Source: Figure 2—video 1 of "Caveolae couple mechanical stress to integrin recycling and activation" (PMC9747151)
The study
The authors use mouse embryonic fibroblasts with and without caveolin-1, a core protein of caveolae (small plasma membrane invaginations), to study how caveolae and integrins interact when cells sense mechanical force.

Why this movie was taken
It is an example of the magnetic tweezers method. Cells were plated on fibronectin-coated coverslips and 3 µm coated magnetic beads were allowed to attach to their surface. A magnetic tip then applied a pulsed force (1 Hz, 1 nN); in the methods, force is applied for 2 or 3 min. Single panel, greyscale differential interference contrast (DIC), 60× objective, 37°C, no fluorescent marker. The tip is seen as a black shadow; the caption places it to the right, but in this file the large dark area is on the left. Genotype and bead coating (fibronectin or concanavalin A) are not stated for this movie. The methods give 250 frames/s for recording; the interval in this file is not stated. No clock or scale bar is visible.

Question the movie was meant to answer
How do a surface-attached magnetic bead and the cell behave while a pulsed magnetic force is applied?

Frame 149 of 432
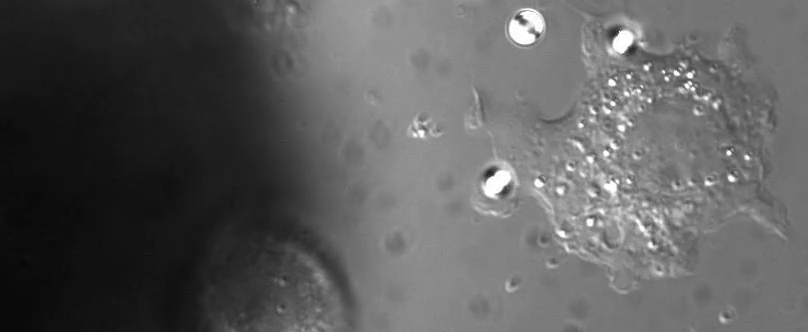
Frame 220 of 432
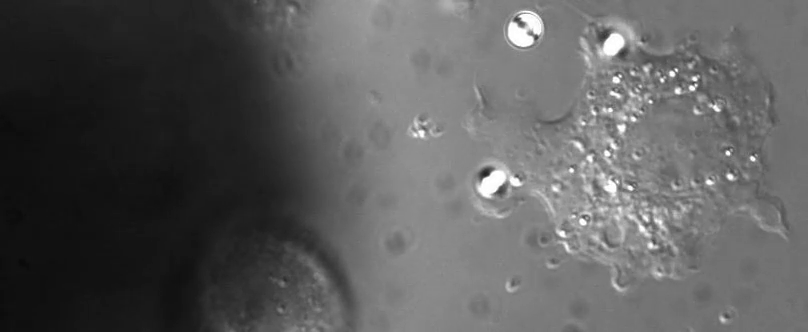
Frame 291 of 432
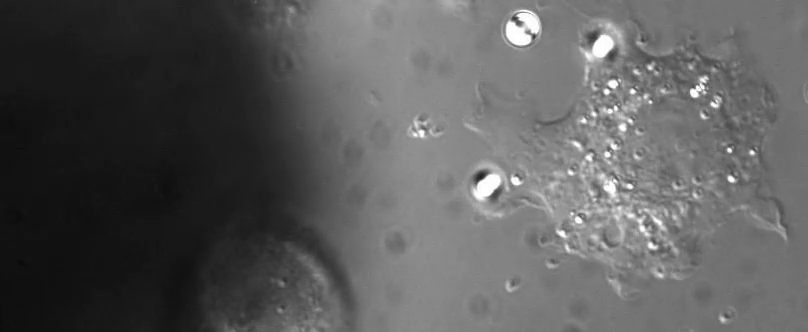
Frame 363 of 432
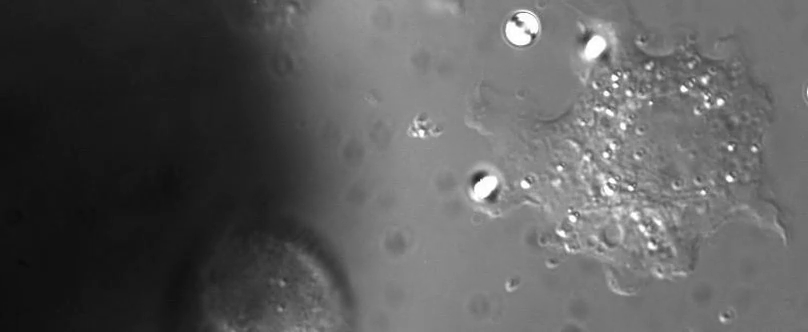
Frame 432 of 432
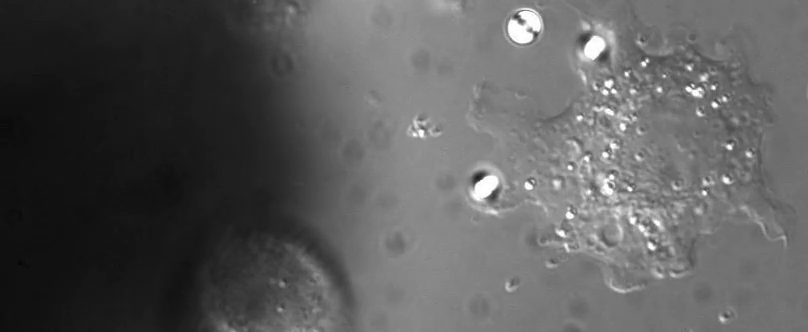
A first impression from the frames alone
Both cell-held beads lose about half their swing while the reference bead loses only about a sixth. Seen (notes): swings fall from 0.64 to 0.30 µm (marginal) and 0.77 to 0.40 µm (upper), against 0.32 to 0.27 µm for the bare-substrate bead. Known: bead attachments can reinforce when talin, vinculin and actin are recruited under repeated pulling. Inference: the beads have crept toward the tip, where magnetic force normally rises, so a weakening pull is unlikely to explain the fall. The tethers have probably stiffened or stopped recoiling fully between pulses. The fall is smaller between about frames 220 and 291, when creep slows but swings hardly change, so stiffening and creep may be partly separate processes.

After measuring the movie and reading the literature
Beads pulled on a cell swing progressively less
In one movie of one fibroblast, two of two attached beads tugged rhythmically by a magnet drift toward it while each tug moves them less, which fits the local stiffening response this assay was built to show.

What cannot be tested comes first: this is one cell in one movie, with no force calibration, no stated coating or genotype, and about 4.5 frames per pulse. The cause of what is seen is therefore inferred.

A fibroblast that senses a pull on its surface receptors can strengthen the link between receptor and cytoskeleton, so the same pull then moves the bead less. This movie was made to show that assay, and the observation is real in 2 of 2 cell-held beads. Over 73 pulses, outward swings fell from 0.613±0.011 to 0.290±0.008 µm (marginal) and 0.728±0.024 to 0.323±0.016 µm (upper), against 0.274±0.012 to 0.232±0.014 µm for the single bead on glass. Recoil declines clearly for both cell beads; the glass bead has no significant trend. Glass debris stays still, trackers agree on the fall, and pulses sampled twice while the force is on show it too.

The decline is uneven. The upper bead's swing collapses near frame 194, nearly doubles by frame 255, then falls again. The statement that swings hardly change between frames 220 and 291 holds only for the marginal bead.

The interpretation is partly supported. Failure to recoil is not the main cause: recoil is 0.93-0.97 (marginal) and 0.87-0.95 (upper) of the outstroke, falling in parallel with it. Phase lag returns to its start in the marginal bead but ends higher in the upper one, so added viscosity is not excluded there. Both beads moved toward the tip, so weakening force is an unlikely main cause. But the glass bead may be stop-limited and is a weak gauge, and all three beads fluctuate partly together (r 0.46-0.62). Cytoplasm motion falls beside the marginal bead but is mixed beside the upper. Active reinforcement, passive strain stiffening and wrapping by membrane folds (seen at the upper bead) remain open. The paper's own concanavalin A beads also show high increments.

The source paper already reports the phenomenon. It defines reinforcement as strengthening that reduces oscillation amplitude, shows this field in Figure 2B, plots a roughly halving trace in Figure 2C and quantifies it by genotype and coating. Similar decreases are published for fibronectin beads on fibroblasts. No other movie replicates it: videos 2 and 3 reuse this footage, and the twisting movie showed no fall but is a weak comparator. What remains is a glass-bead comparison and a recoil measurement: quality checks, not new biology.

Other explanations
1. Falling or fluctuating force: about 15% as main cause. For: detrended swings co-vary (marginal-upper r=0.62; each with glass 0.46-0.47), all dip near frame 194, and the glass bead itself ends 15-20% lower. It snaps between flat plateaus as if stop-limited, so its steadiness may hide a force change. Against: no significant log trend; beads approach the tip (about 3-5 µm by shadow edge, but part of that is apparent shift of the edge).
2. Geometry: settling or wrapping by membrane; about 15% as main cause. For: the upper bead changes DIC appearance and sits among new folds. Not tested.
3. Passive strain stiffening or a taut tether: within the stiffening account, not excluded, perhaps a third of it.
4. Incomplete recoil as cause: unlikely. Recoil/outstroke stays 0.87-0.97, although the first pulse recovers only about 0.7 and net creep continues.
5. Undersampling or tracking: unlikely. The fall persists in 2-sample pulses and in the fundamental; 3-sample check is thin, and frame timing looks irregular near frames 144-162.

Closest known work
Nearest: PMC9747151 (opened), same phenomenon and same field; left over is only the reference-bead comparison, recoil fraction and uneven time course.
PMC6726196 (opened passages): fibronectin beads, repeated pulses, about 30% smaller displacement after the first pulse with vinculin, absent in vinculin-null MEFs; lower force, 5 s pulses.
PMC6242995 (opened passages): fibronectin beads on fibroblasts, five 4 s pulses, displacement decreases each pulse.
PMC8061695 (opened passages): review covering a model of fibroblast deformation under cyclic magnetic bead pulling with a plastic term (Bonakdar 2016, cited, not opened).
PMC8270983 (opened passages): talin-dependent reinforcement versus softening; other force methods.
PMC6299284 (opened passages): incomplete reversibility after stretch and release.
PMC2712146: could not be opened.

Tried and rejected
Incomplete recoil as cause. Undersampling (weak for 3-sample pulses). Tracker artefact. Stage shake. Saturated-patch tracking of the glass bead failed after about frame 308 and was dropped; template trackers used. A fourth bead at the right edge was too cropped to use. Twisting movie as comparator: too weak. Cytoplasm maps: qualitative and mixed. Checks failed with errors and gave no results.

